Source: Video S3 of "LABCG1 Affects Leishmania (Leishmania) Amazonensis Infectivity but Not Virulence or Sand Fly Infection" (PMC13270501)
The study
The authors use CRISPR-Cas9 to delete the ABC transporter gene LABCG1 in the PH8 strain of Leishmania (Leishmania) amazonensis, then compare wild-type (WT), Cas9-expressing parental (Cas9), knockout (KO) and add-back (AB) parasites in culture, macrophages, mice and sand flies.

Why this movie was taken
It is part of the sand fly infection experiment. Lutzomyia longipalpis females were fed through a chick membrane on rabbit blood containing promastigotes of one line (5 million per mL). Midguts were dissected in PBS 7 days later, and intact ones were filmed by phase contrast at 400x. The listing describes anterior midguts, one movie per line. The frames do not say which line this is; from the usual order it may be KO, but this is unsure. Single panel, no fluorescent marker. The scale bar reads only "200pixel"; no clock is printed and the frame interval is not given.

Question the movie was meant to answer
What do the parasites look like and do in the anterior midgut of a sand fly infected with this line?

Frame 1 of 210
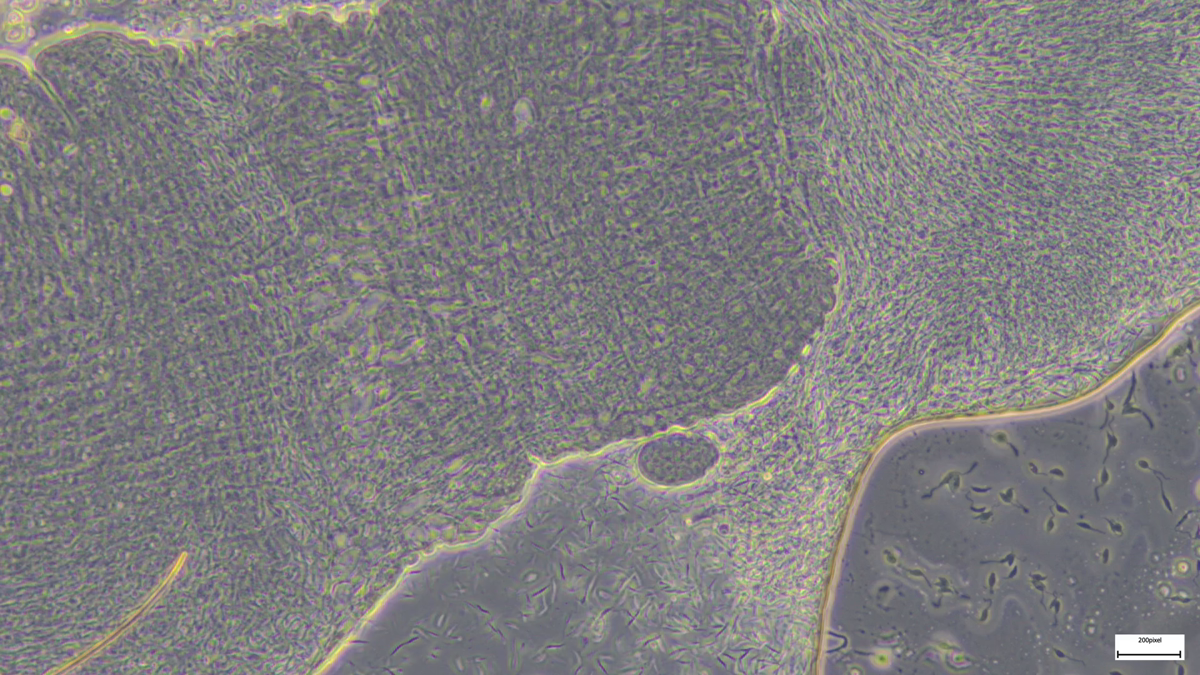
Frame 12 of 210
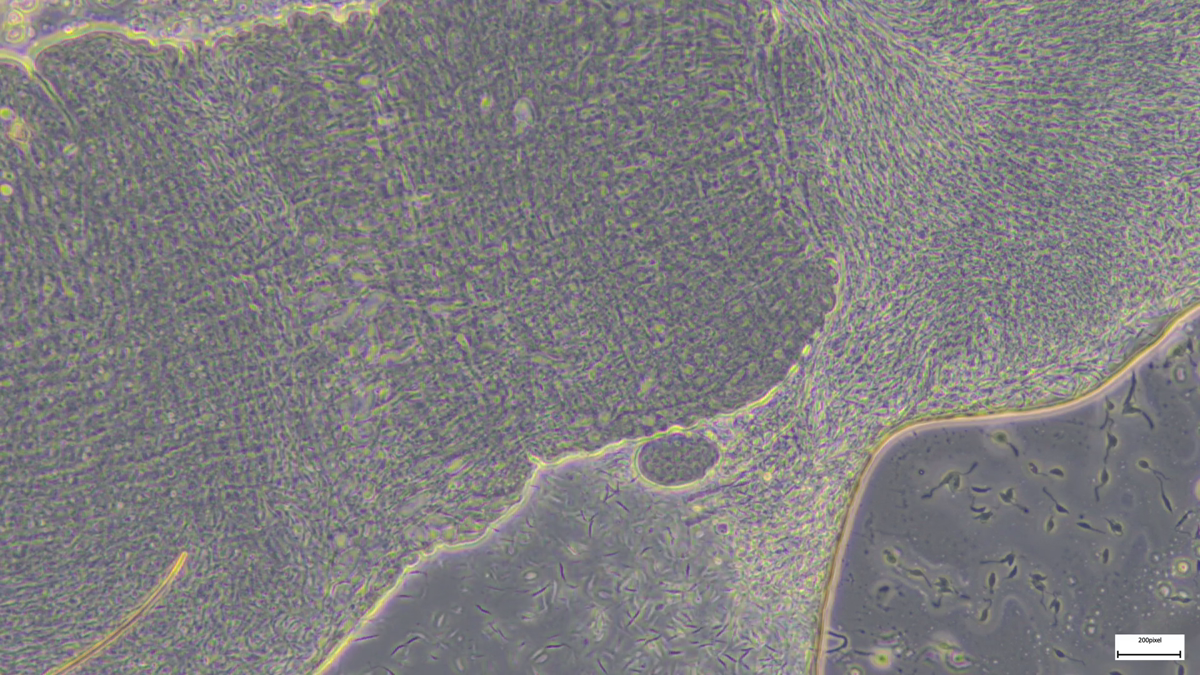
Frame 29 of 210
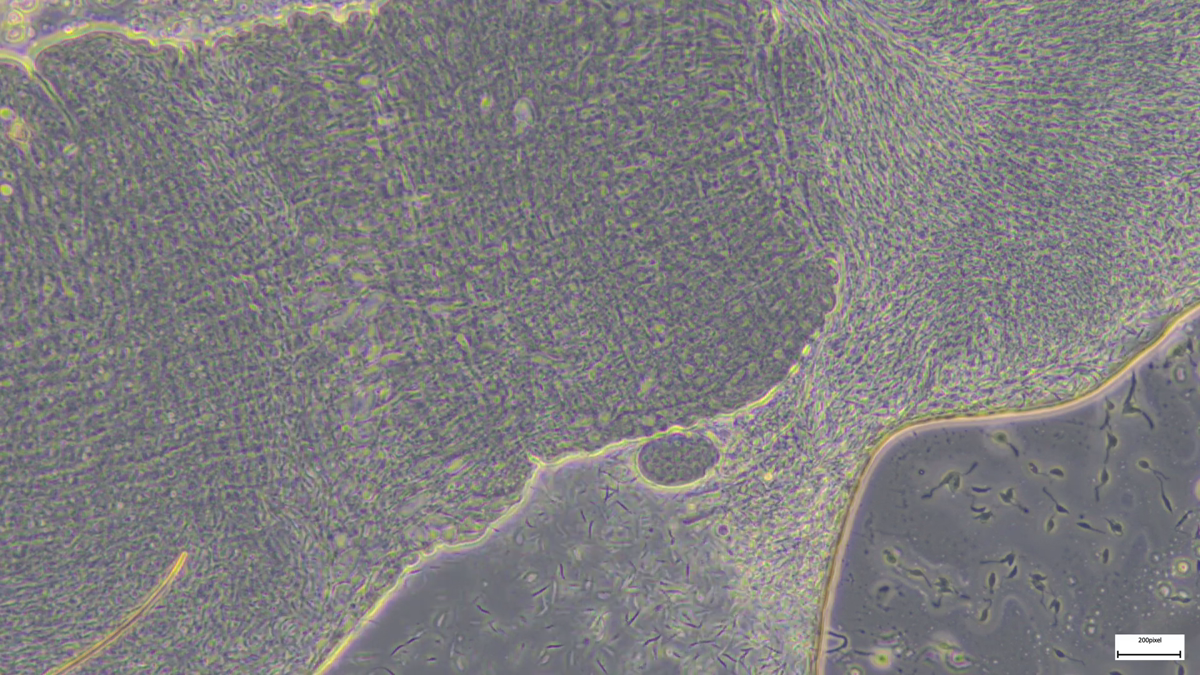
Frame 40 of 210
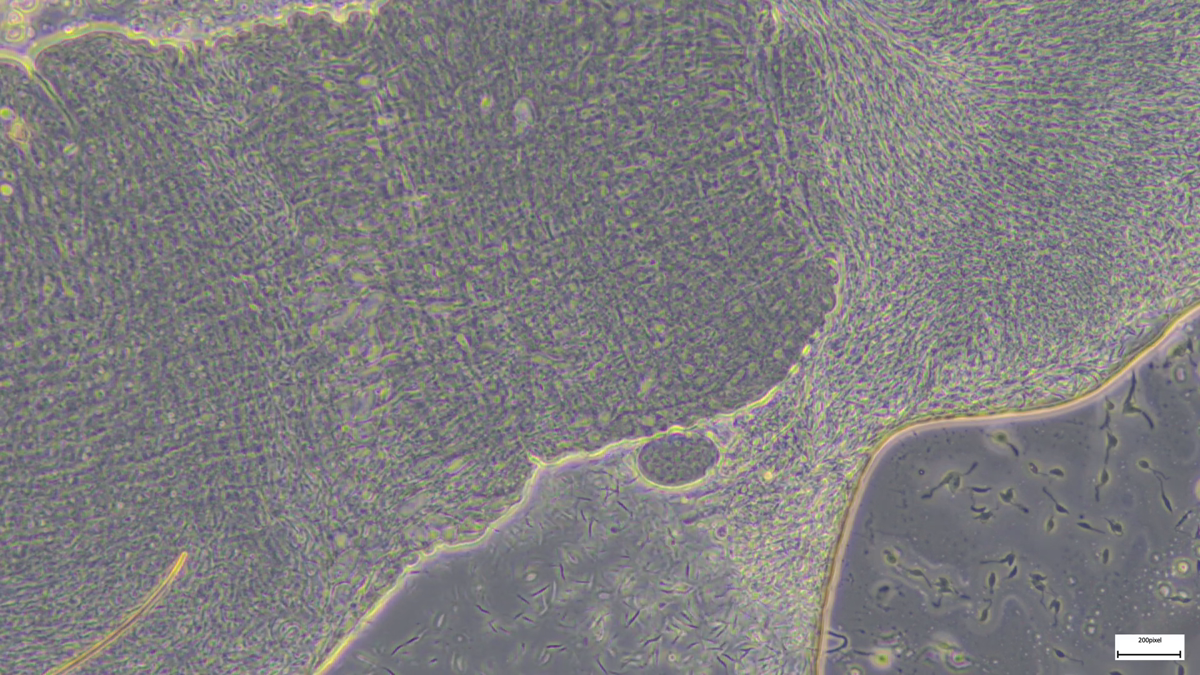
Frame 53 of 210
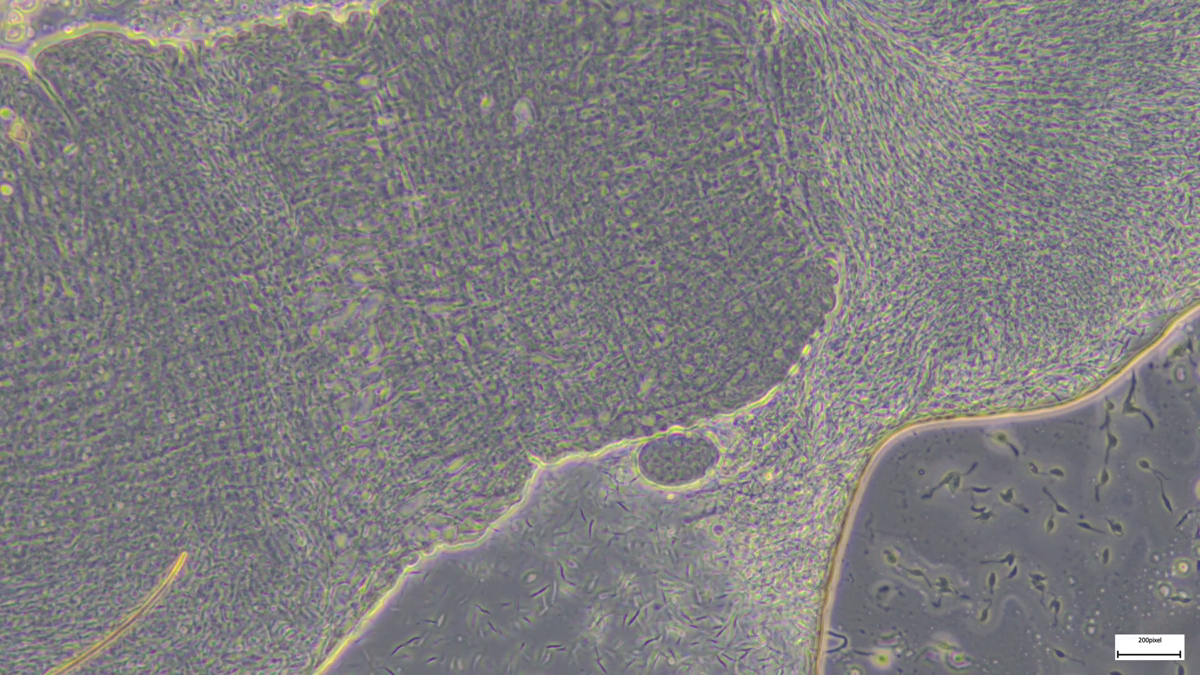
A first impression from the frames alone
Sustained one-way stream of parasites in a gut that does not contract, with no visible outlet. Seen when consecutive frames were followed: slender cells in the channel move together in one direction from start to end, fastest in mid-channel, with weaker side currents joining and stationary wall striations showing through. The sampled frames show no plume or build-up where the channel approaches the pool, so the moving material must turn, spread at another depth or leave elsewhere. Inference: pressure from flattening or a leak is the simplest driver. Two alternatives are collective swimming of aligned promastigotes, or flow that the parasites themselves pump through a confined lumen. If parasites contribute, crowding in the anterior gut could help transport them.

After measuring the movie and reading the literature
Parasite stream is probably leakage from a dissected gut
In a dissected sand fly gut, packed Leishmania drift steadily along a channel and off the bottom of the picture; in two of three companion movies similar streams, carrying lifeless-looking droplets along with the parasites, run to gaps in the gut edge, so this stream is most likely gut contents leaking out rather than parasites swimming together.

What cannot be decided comes first. This stream's outlet is outside the picture, there were no beads or killed parasites, and neither time nor length is calibrated. Its cause is therefore inferred.

The movie, S3 (knockout) by elimination from the supplement caption, shows a dissected infected midgut with packed parasites inside and outside its outline. The one-way stream is real: one channel in the variance map, the same slope in 3 of 3 kymographs, zero flux in 10 of 10 rows after shuffling frames. It runs at 0.2 px/frame at the top, up to 0.9 in mid-channel and 0.2 at the bottom. The centre is fastest, 2 of 3 side branches feed it, and the wall is still at 2 of 2 sites.

'No visible outlet' is a matter of framing. From y=450 to 645 flux stays at 15-19 px2/frame as the stream widens, then it crosses the lower edge.

Two of three sister movies show where such streams go. In S2 (Cas9) two streams, and in S4 (add-back) one, run to gaps in the gut edge and spread outside, 3 of 3 outlets seen. These movies also contain natural beads. In S2, 3 of 4 round bodies ride with the parasites at 0.48, 0.36 and 0.17 px/frame, as fast as or faster than most nearby cells, and the fourth is still where the cells are still. In S4, 3 of 3 move to the gap. Fluid is flowing, and the cells do not outrun it.

Some measurements do not help. Flux does not balance across the S2 gap. The outside mass drifts at 8 of 8 sites in S1 but is still at 3 of 8 in S2 and 4 of 9 in S4, and barely moves in S3. S1 shows no narrow stream. The upper S3 channel failed the rigid-transport test. Tracers do not say what drives the fluid, so pumping by parasites is disfavoured rather than excluded.

Leakage from a damaged, flattened gut is the best reading, about 82%. It fits plug parasites that look immobile until freed (PMC2675784). The nearest active alternative is the swarming described for trypanosomes in dissected tsetse (PMC5570225). Crowd-assisted transport gains no support here, and paralysed L. mexicana fail to reach the anterior gut (PMC6615630).

The paper reports only a dense mass of live parasites in 'fully intact' guts; Figure 6 and both graphical-abstract files show no flow. Counts in Figure 6B came from homogenised midguts, and nothing here bears on them. What remains is a caution: motion in such movies should not be read as natural parasite movement.

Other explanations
(a) Collective swimming of aligned promastigotes as the main driver, about 8%. For: live swimmers are present in the pools (tracks); trypanosomes show channel-guided biased swimming and swarms that move tissue in dissected tsetse (PMC5570225). Against: in S2 droplets keep pace with or exceed nearby cells at 4 of 4 bodies, counting the still one; streams end at gaps in 3 of 3 cases. Untested in this channel.
(b) Parasites pump the fluid, about 5%. Droplets riding along would also be expected here, so the tracer test does not exclude it. Against: streams target gaps, and S4 droplets are fast in a lane that looks free of packed cells.
(c) Gut contraction, about 2%. Against: still tissue at 2 of 2 sites, no pulses in 3 kymographs.
(d) Drift, focus or codec, about 1%. Against: a check registration, 10 of 10 shuffled rows null. It affects speed accuracy only.
(e) Another passive or preparation cause, for example evaporation or capillary flow without a tear, about 2% on its own; S4 shows a fast current in outside fluid at the left, and as a driver of leakage it cannot be separated from coverslip pressure.

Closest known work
Nearest: PMC5570225 (opened), Trypanosoma brucei in dissected tsetse: crowded parasites in channels, direction-biased swimming, swarms that move tissue, and the authors suggest shifts in the dissected specimen changed the pressure. Same: dissected infected gut, crowded kinetoplastids in confinement. Differs: active beating resolved at 250 fps; no stream to gaps reported in the passages read.
PMC2675784 (opened in passages): the Leishmania plug is like a cell pellet in gel, immobile in situ, motile when freed. Differs: no flow.
PMC6615630 (opened in passages): paralysed L. mexicana do not reach the anterior gut of Lu. longipalpis; a migration test, not a flow one.
PMC8396784 (opened in passages): micro-CT of the plug in whole flies; static.
PMC8238501, PMC6333917: not opened, seen in search.
Left as new: only a measurement of leakage in these preparations, and a caution about reading such movies; no new biology.

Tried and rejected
Short-lag PIV locked on zero because of codec copying and wall texture. Rigid-transport matching failed in the upper channel (zero-shift peak) and held over 60-90 frames only at the lowest station (0.56, 0.43, 0.36 at 30, 60, 90 frames); S2 streams also decorrelated, 0.25-0.49 at 90 frames. The outside-mass test was mixed: see best_explanation. S2 flux closure failed. A first tracer run used wrong seed positions and is discarded; the correctly seeded run is a check. Moving bright spots in S3 (39 of 541) drift with the stream at lower speeds than PIV in mid-channel but cannot be told from cell texture, so they are not used as tracers. Swimmer speeds gave too few, biased tracks. Side branch A not confirmed. No slowing with time seen, so no sign of pressure relaxing.

